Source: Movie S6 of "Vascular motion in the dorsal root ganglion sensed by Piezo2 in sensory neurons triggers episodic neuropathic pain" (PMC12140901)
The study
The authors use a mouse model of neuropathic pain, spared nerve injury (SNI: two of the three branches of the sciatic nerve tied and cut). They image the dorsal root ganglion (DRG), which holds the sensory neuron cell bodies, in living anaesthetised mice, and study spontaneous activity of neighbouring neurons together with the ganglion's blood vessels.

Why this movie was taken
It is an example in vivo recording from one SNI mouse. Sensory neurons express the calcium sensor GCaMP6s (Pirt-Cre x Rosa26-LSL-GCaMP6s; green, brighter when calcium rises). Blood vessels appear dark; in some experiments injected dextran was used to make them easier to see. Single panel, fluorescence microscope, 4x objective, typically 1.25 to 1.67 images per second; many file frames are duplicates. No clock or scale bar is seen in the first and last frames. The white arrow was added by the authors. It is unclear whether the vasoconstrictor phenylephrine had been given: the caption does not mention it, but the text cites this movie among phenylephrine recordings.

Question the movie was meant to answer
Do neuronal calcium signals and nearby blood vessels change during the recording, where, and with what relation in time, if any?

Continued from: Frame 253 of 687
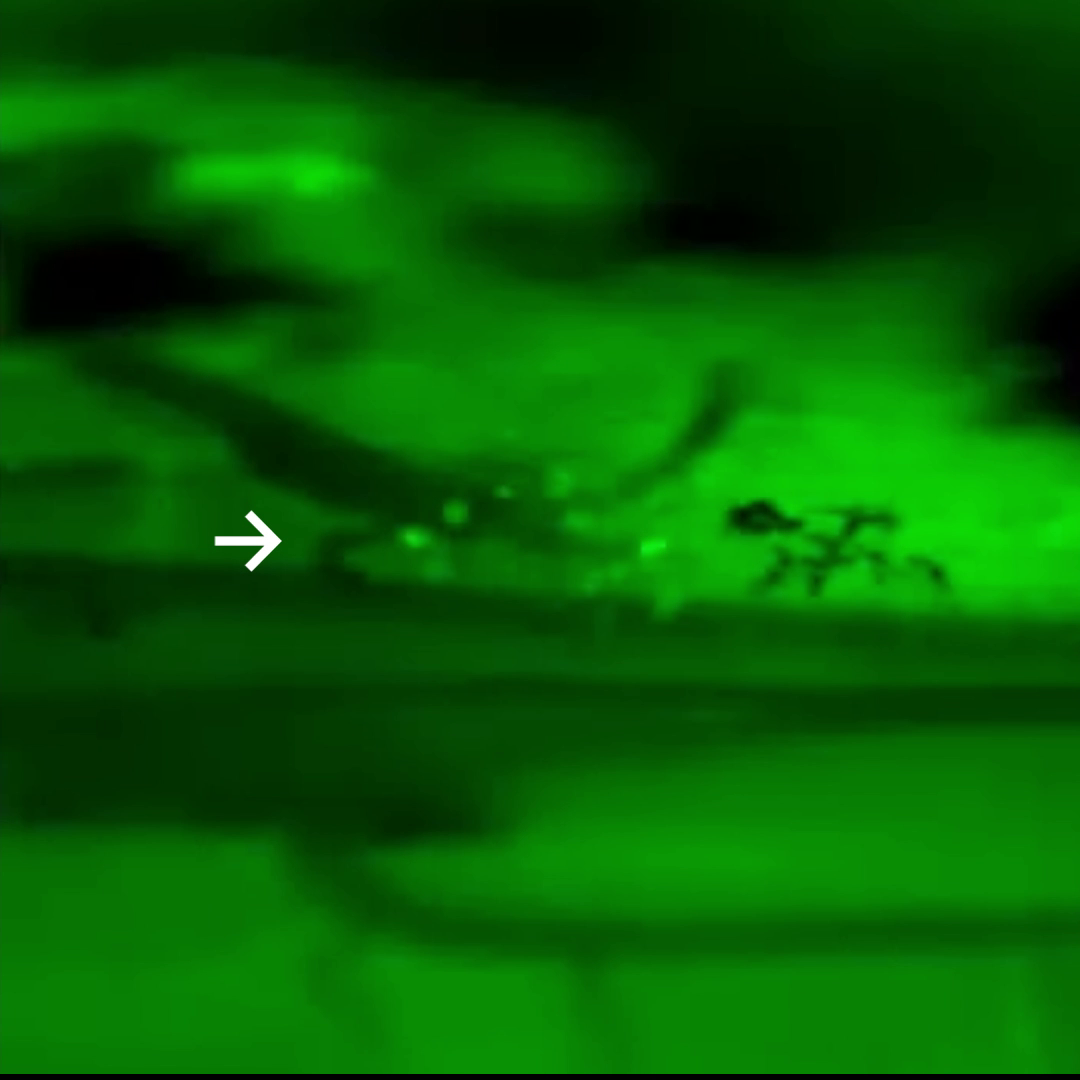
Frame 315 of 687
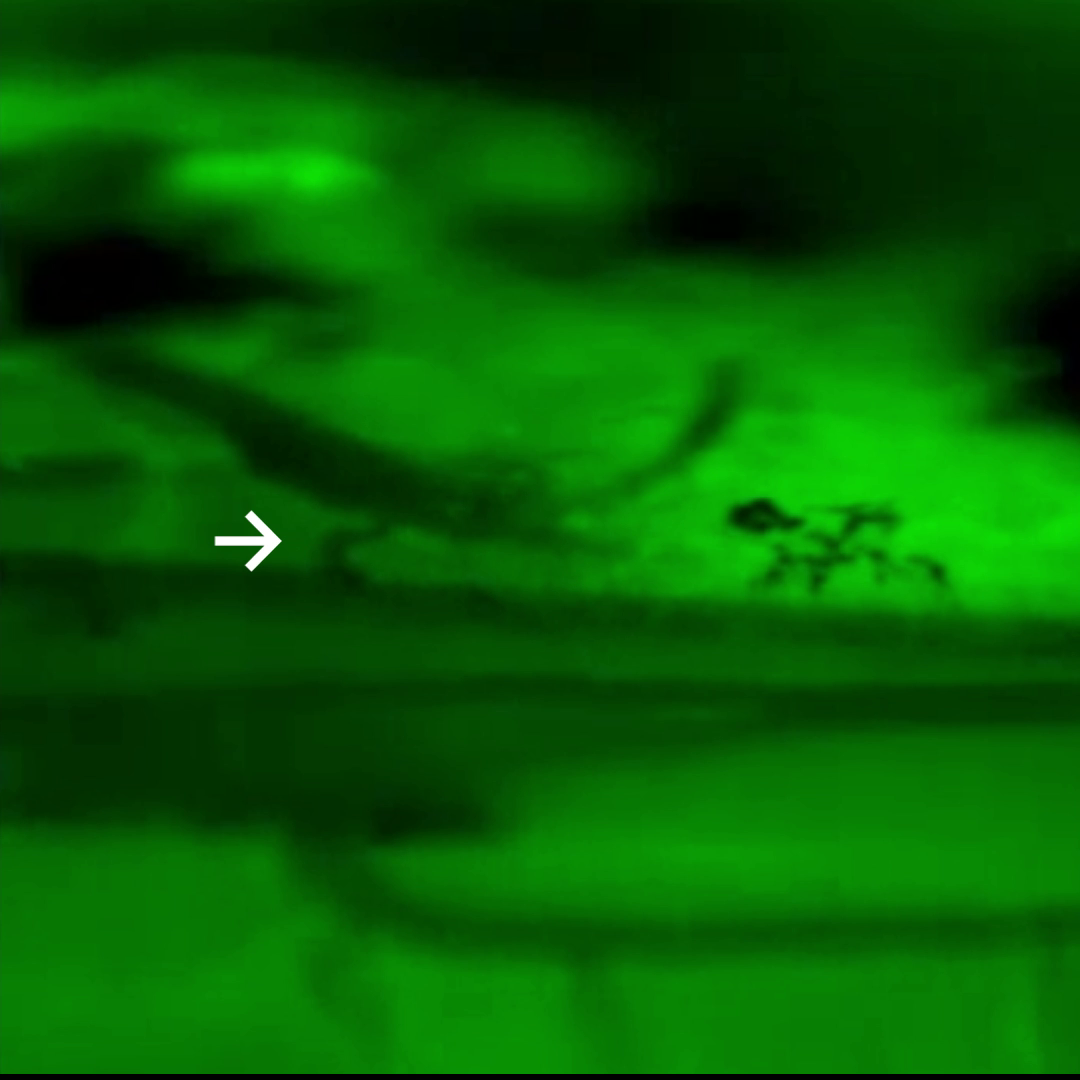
The recruited sensory neurons return to calcium baseline over this interval, and they do so at different times. Several somata near the starting site and toward the melanocytes had already lost half their signal by about frame 237 to 253, whereas the late cells along the trunk and near the hooked branch, and one toward the melanocytes, reach half only at about 277 to 281; nearly all are dark by 305. Most transients last some 30 to 50 frames at half height, so most cells that started late also finish late. This fits each neuron running its own burst and then pumping calcium out, and gives no need for a shared drive to be withdrawn at one moment, although a local drive that fades in the same sequence would look alike. The melanocytes stay crisp, so defocus does not explain the loss.

The trunk's junction end is dark and continuous again. Its earlier paleness could therefore have been glow from overlying somata, although brief narrowing that reversed as the cells quietened remains possible. The hooked branch stays filled throughout, which argues that filling alone does not sustain firing. Diffuse glow keeps building in the formerly dark area beyond the curved branch; it holds no somata and outlasts the burst, so out-of-focus tissue or fluid is likelier than neuronal calcium.

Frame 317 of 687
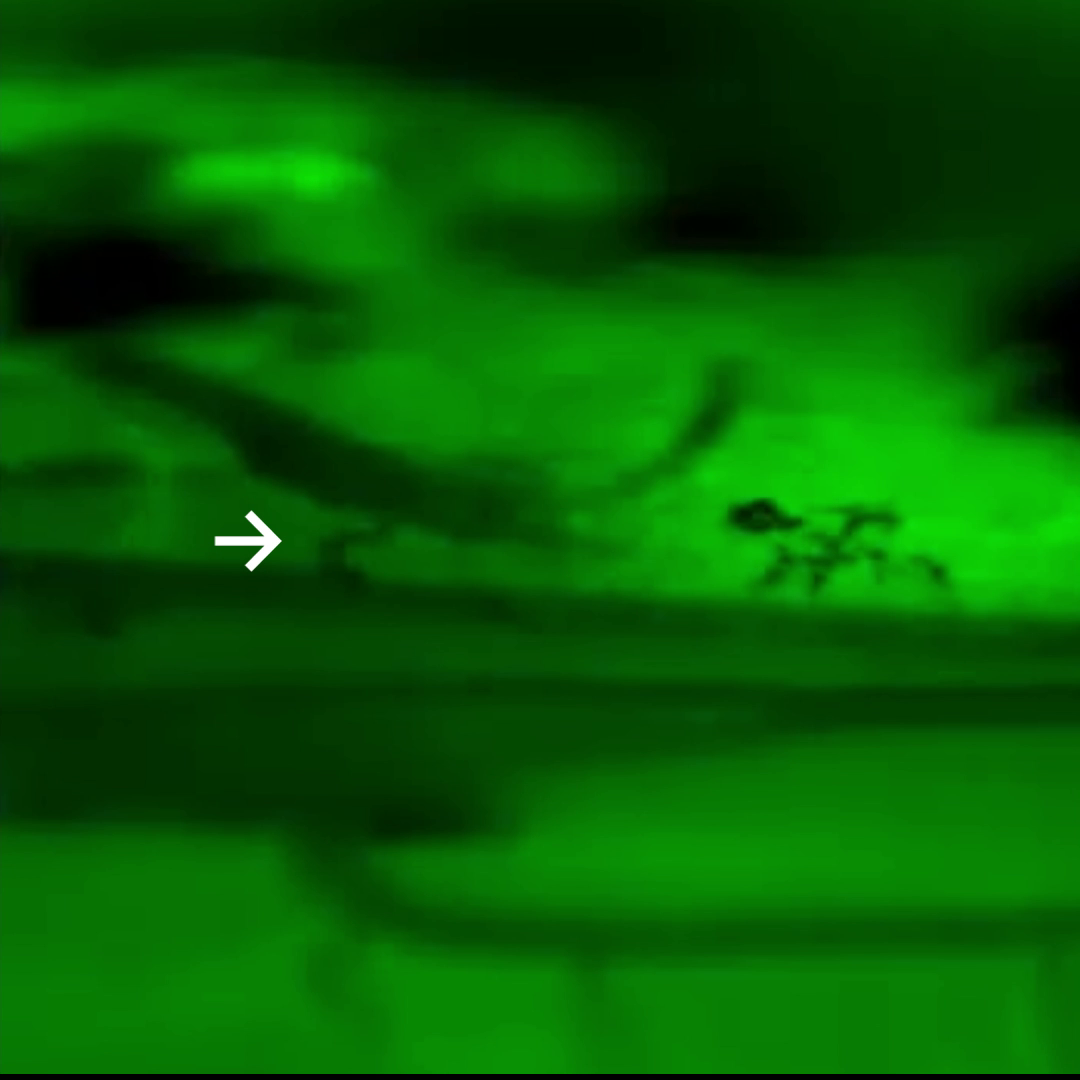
The sensory neurons stay quiet over this short step: no soma along the trunk, near the hooked branch or toward the melanocytes reloads with calcium. The silence fits membrane potentials resting below burst threshold once the earlier drive had gone, but the interval may hold only one or two new images, so it cannot show whether the cells are refractory or simply between bursts. The evenly bright tissue around the melanocytes keeps its glow, as expected of resting GCaMP6s and out-of-focus fluorescence rather than firing.

The hooked branch remains filled, and the trunk and curved branch keep their calibre, so the vessels show no delayed response to the burst that has just ended. The fine strands at the trunk's junction end blur together here, but the whole image softens at this step, so that is not evidence of small vessels closing or emptying.

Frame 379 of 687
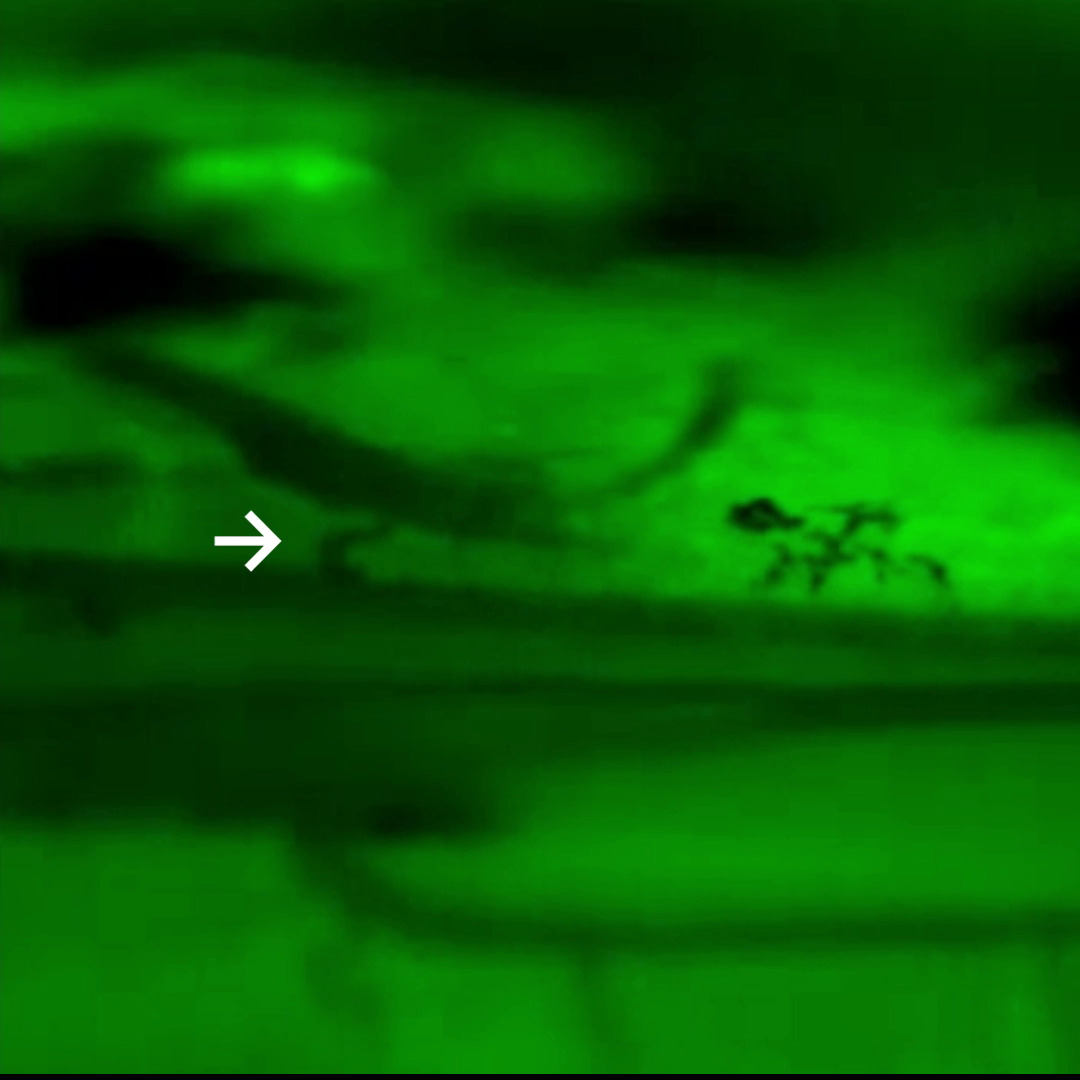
The sensory neurons remain silent for the whole interval. No soma at the junction of trunk and curved branch, along the trunk, near the hooked branch or toward the melanocytes brightens, so no cell has reloaded enough calcium to register. This answers part of what the last short step could not: the first pair faded and a cell there fired again within a few tens of frames, whereas the pause after the cluster burst is already clearly longer. The cells are therefore not bursting at a fixed short interval. Prolonged firing may have left them less excitable, for example through sodium-pump activity or calcium-activated potassium channels, or the drive may simply not have returned; GCaMP6s cannot separate these.

The hooked branch stays filled, and the trunk and curved branch keep their calibre. The diffuse glow beyond the curved branch goes on rising while the neurons are silent, and the curved branch looks paler under it, which is haze over the vessel and not emptying. A filled branch alongside sustained silence strengthens the case that filling alone does not keep neurons firing, though it could still act as a trigger when it changes.

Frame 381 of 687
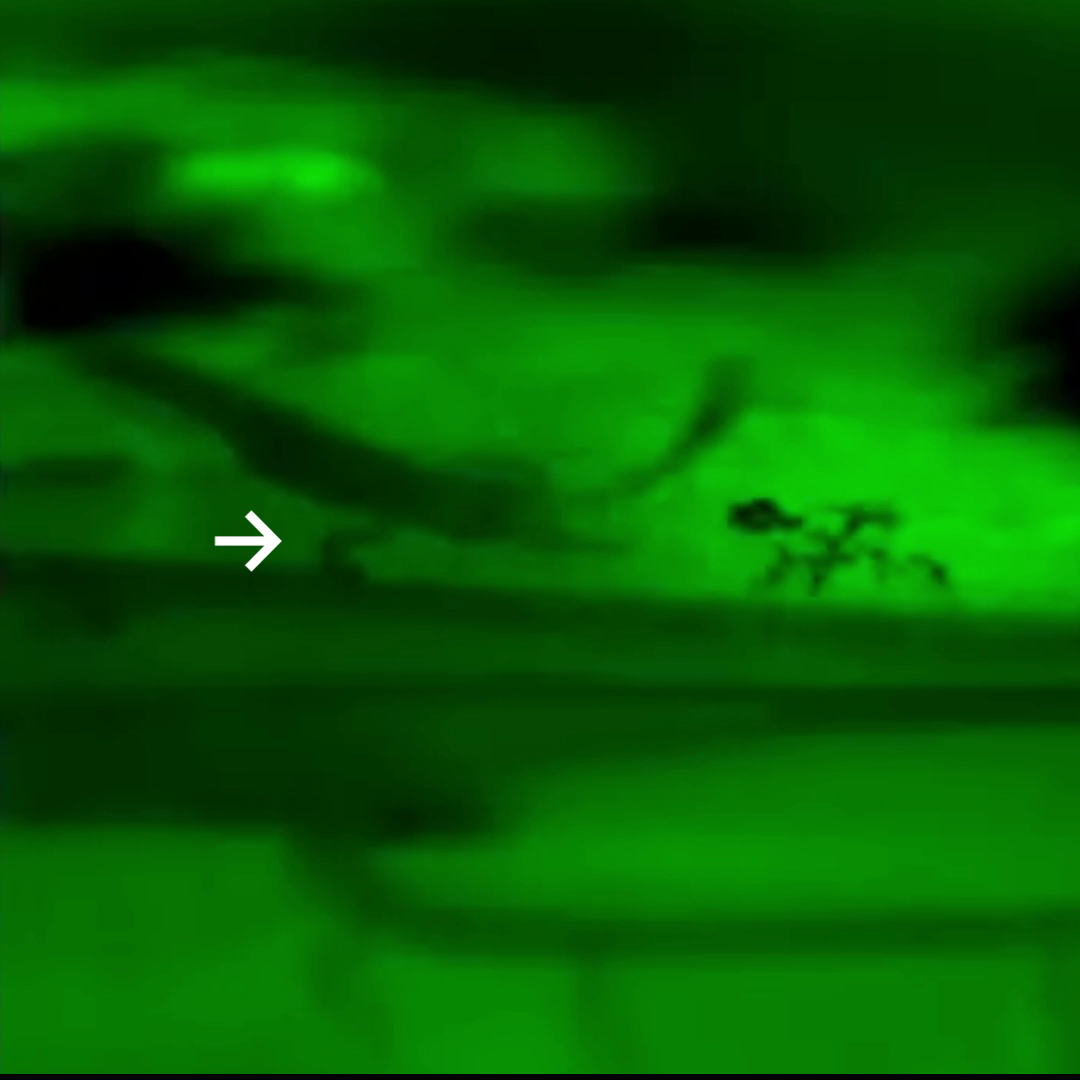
The sensory neurons stay silent over this short step: GCaMP6s rises in no soma at the junction of trunk and curved branch, along the trunk, near the hooked branch or around the melanocytes. The quiet after the cluster burst simply continues, and with perhaps only one or two new images here, it adds little evidence on whether the cells are less excitable or just lack their drive.

The hooked branch remains filled, and the trunk and curved branch keep their course and calibre, so the mural cells show no constriction or dilation. The branch's foot and the tissue texture around the melanocytes look slightly smoother, but fine detail softens across the whole field, so this does not indicate a vessel emptying or calcium falling. Neurons and vessels are therefore both steady here, which gives a baseline for judging any later change but no new test of how they are linked.

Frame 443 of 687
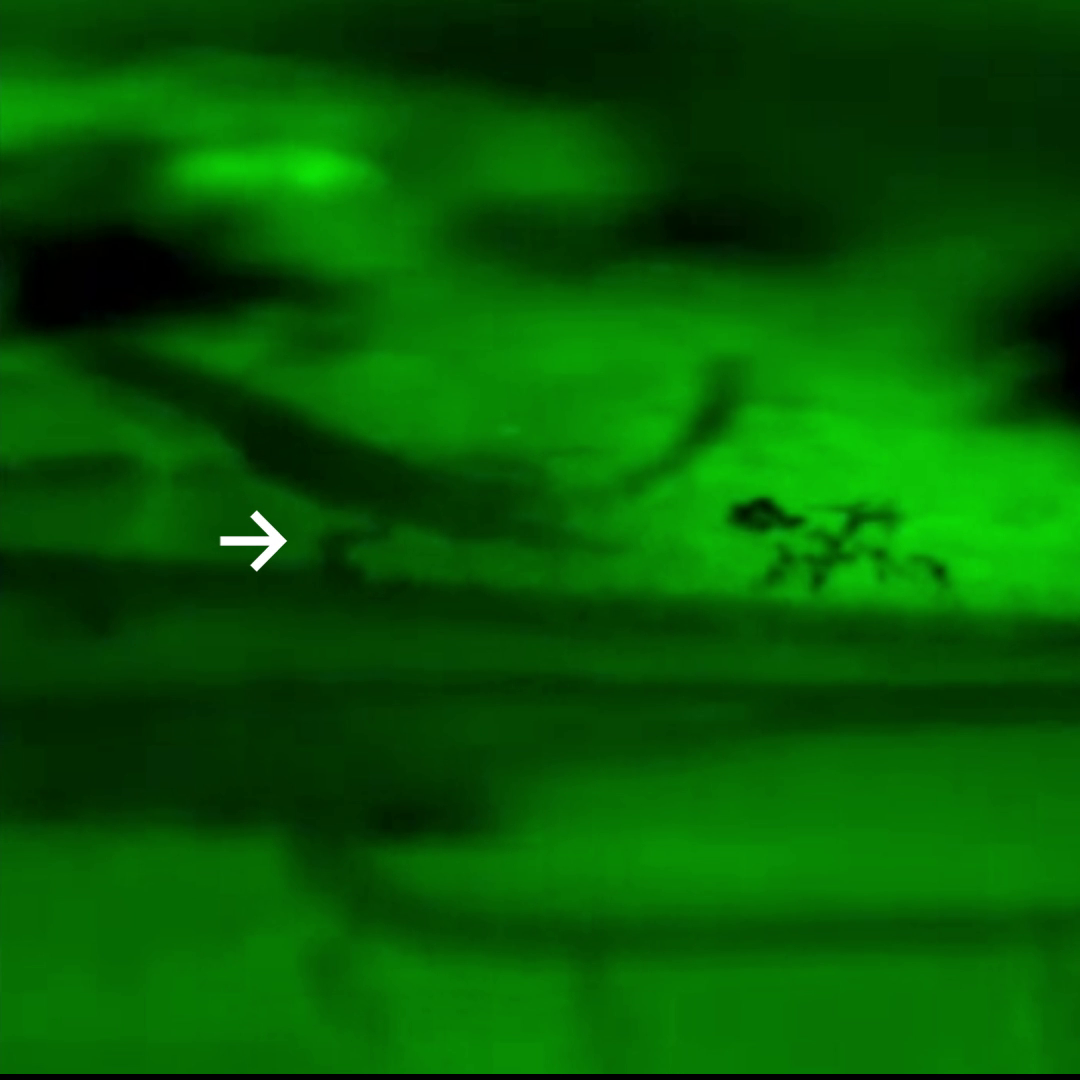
The sensory neurons stay silent through this whole interval, with no soma loading calcium at the junction of trunk and curved branch, along the trunk, near the hooked branch or around the melanocytes. The quiet since the cluster burst, about 140 frames, is approaching the length of the whole active period before it, so the injured ganglion probably fires in rare episodes, not at a steady rate. Reduced excitability after the burst would have to be long-lasting to explain this, and the absence of a trigger fits at least as well.

GCaMP6s glow around the melanocytes dims by only a few per cent and diffusely. Individual cells do not stand out, so bleaching or a small focus change is likelier than synchronised calcium clearance. A faint pinpoint just beside the trunk is too small to count as a firing soma.

The hooked branch stays filled, and the trunk and curved branch keep their calibre. Vessels and neurons are thus steady together, which is compatible with a link between their changes but does not test it.

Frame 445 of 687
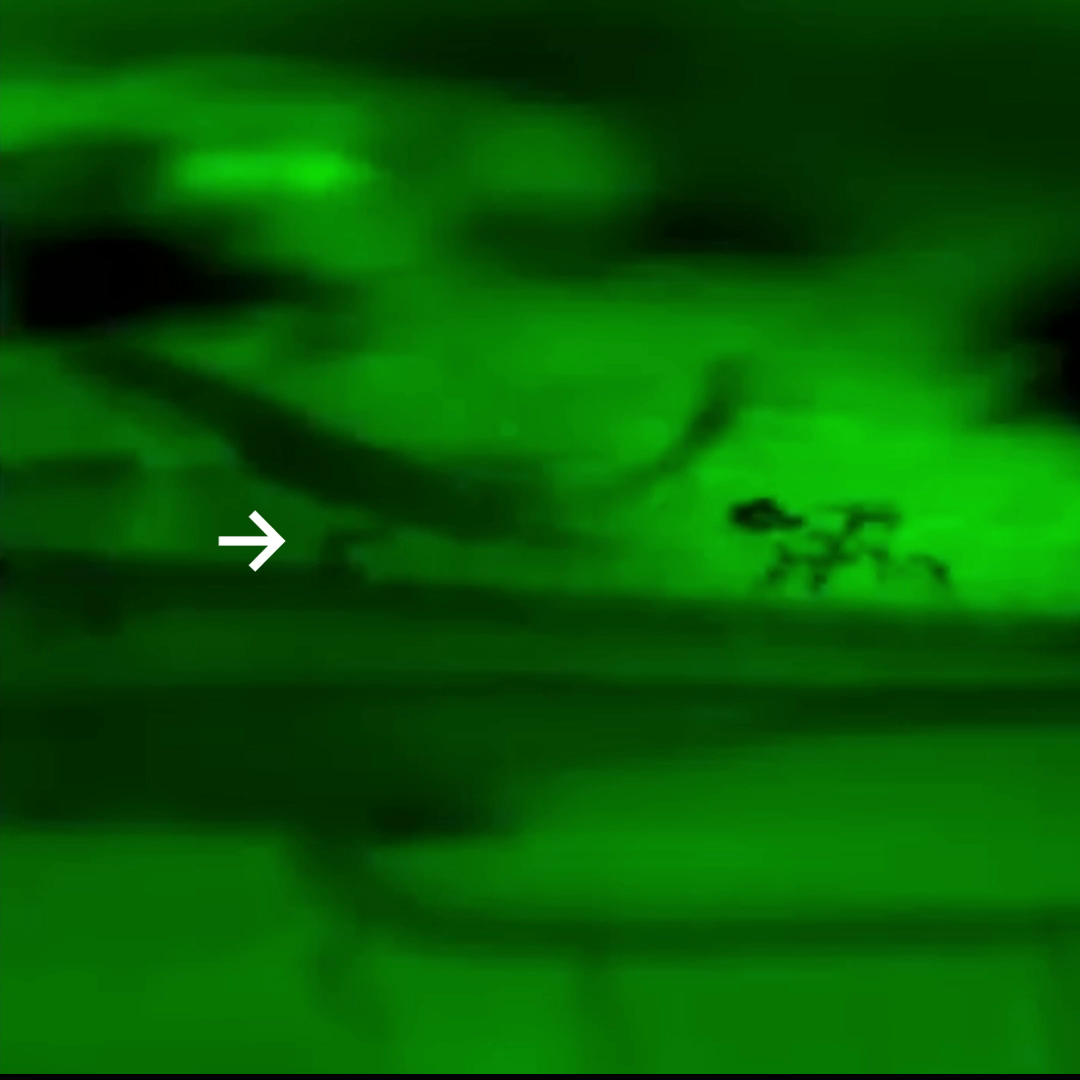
The sensory neurons remain silent over this short step: no soma loads calcium at the junction of trunk and curved branch, along the trunk, near the hooked branch or around the melanocytes. Their membrane potentials are probably still below burst threshold, but with perhaps only one or two new images here, the step barely extends the long quiet period and cannot separate lowered excitability from a missing trigger.

The hooked branch keeps its course and the trunk and curved branch keep their calibre, so the mural cells show no visible constriction or dilation. The hooked branch looks paler and its foot less sharply outlined, but fine detail softens across the whole field at the same moment, so this is not evidence of the branch emptying. The faint pinpoint beside the trunk blurs in the same way, and its weakening should not be read as calcium clearance.

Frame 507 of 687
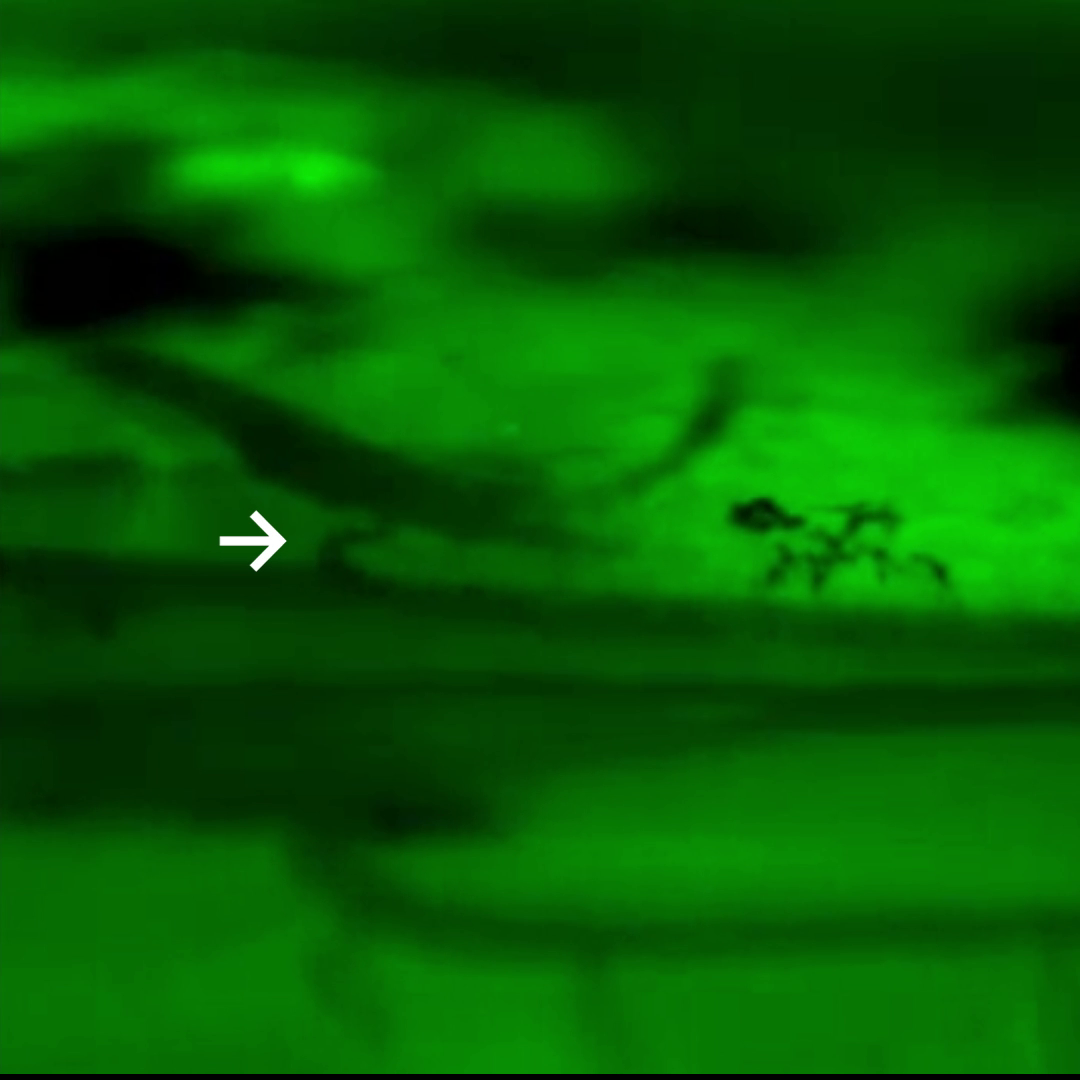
The sensory neurons stay silent, and the vessels change little. The hooked branch keeps a compact dark foot through about frame 487; by 507 the edge where it joins the long vessel slopes more smoothly, with fine dark grain along it. Blood could have redistributed slightly along the branch as mural tone or inflow pressure shifted, but its outline is otherwise the same. The whole tissue has also crept by a fraction of a soma diameter since the start, while the arrow stays in place, so any impression that the branch reaches farther toward the arrow can come from drift. The calibre of the branch does not clearly narrow or widen, and the trunk and curved branch hold theirs.

No soma around these vessels loads calcium, and the pinpoint beside the trunk merely sharpens again. The interval therefore gives no firm vascular step against which to test the neurons; it mainly extends the silence after the cluster burst.

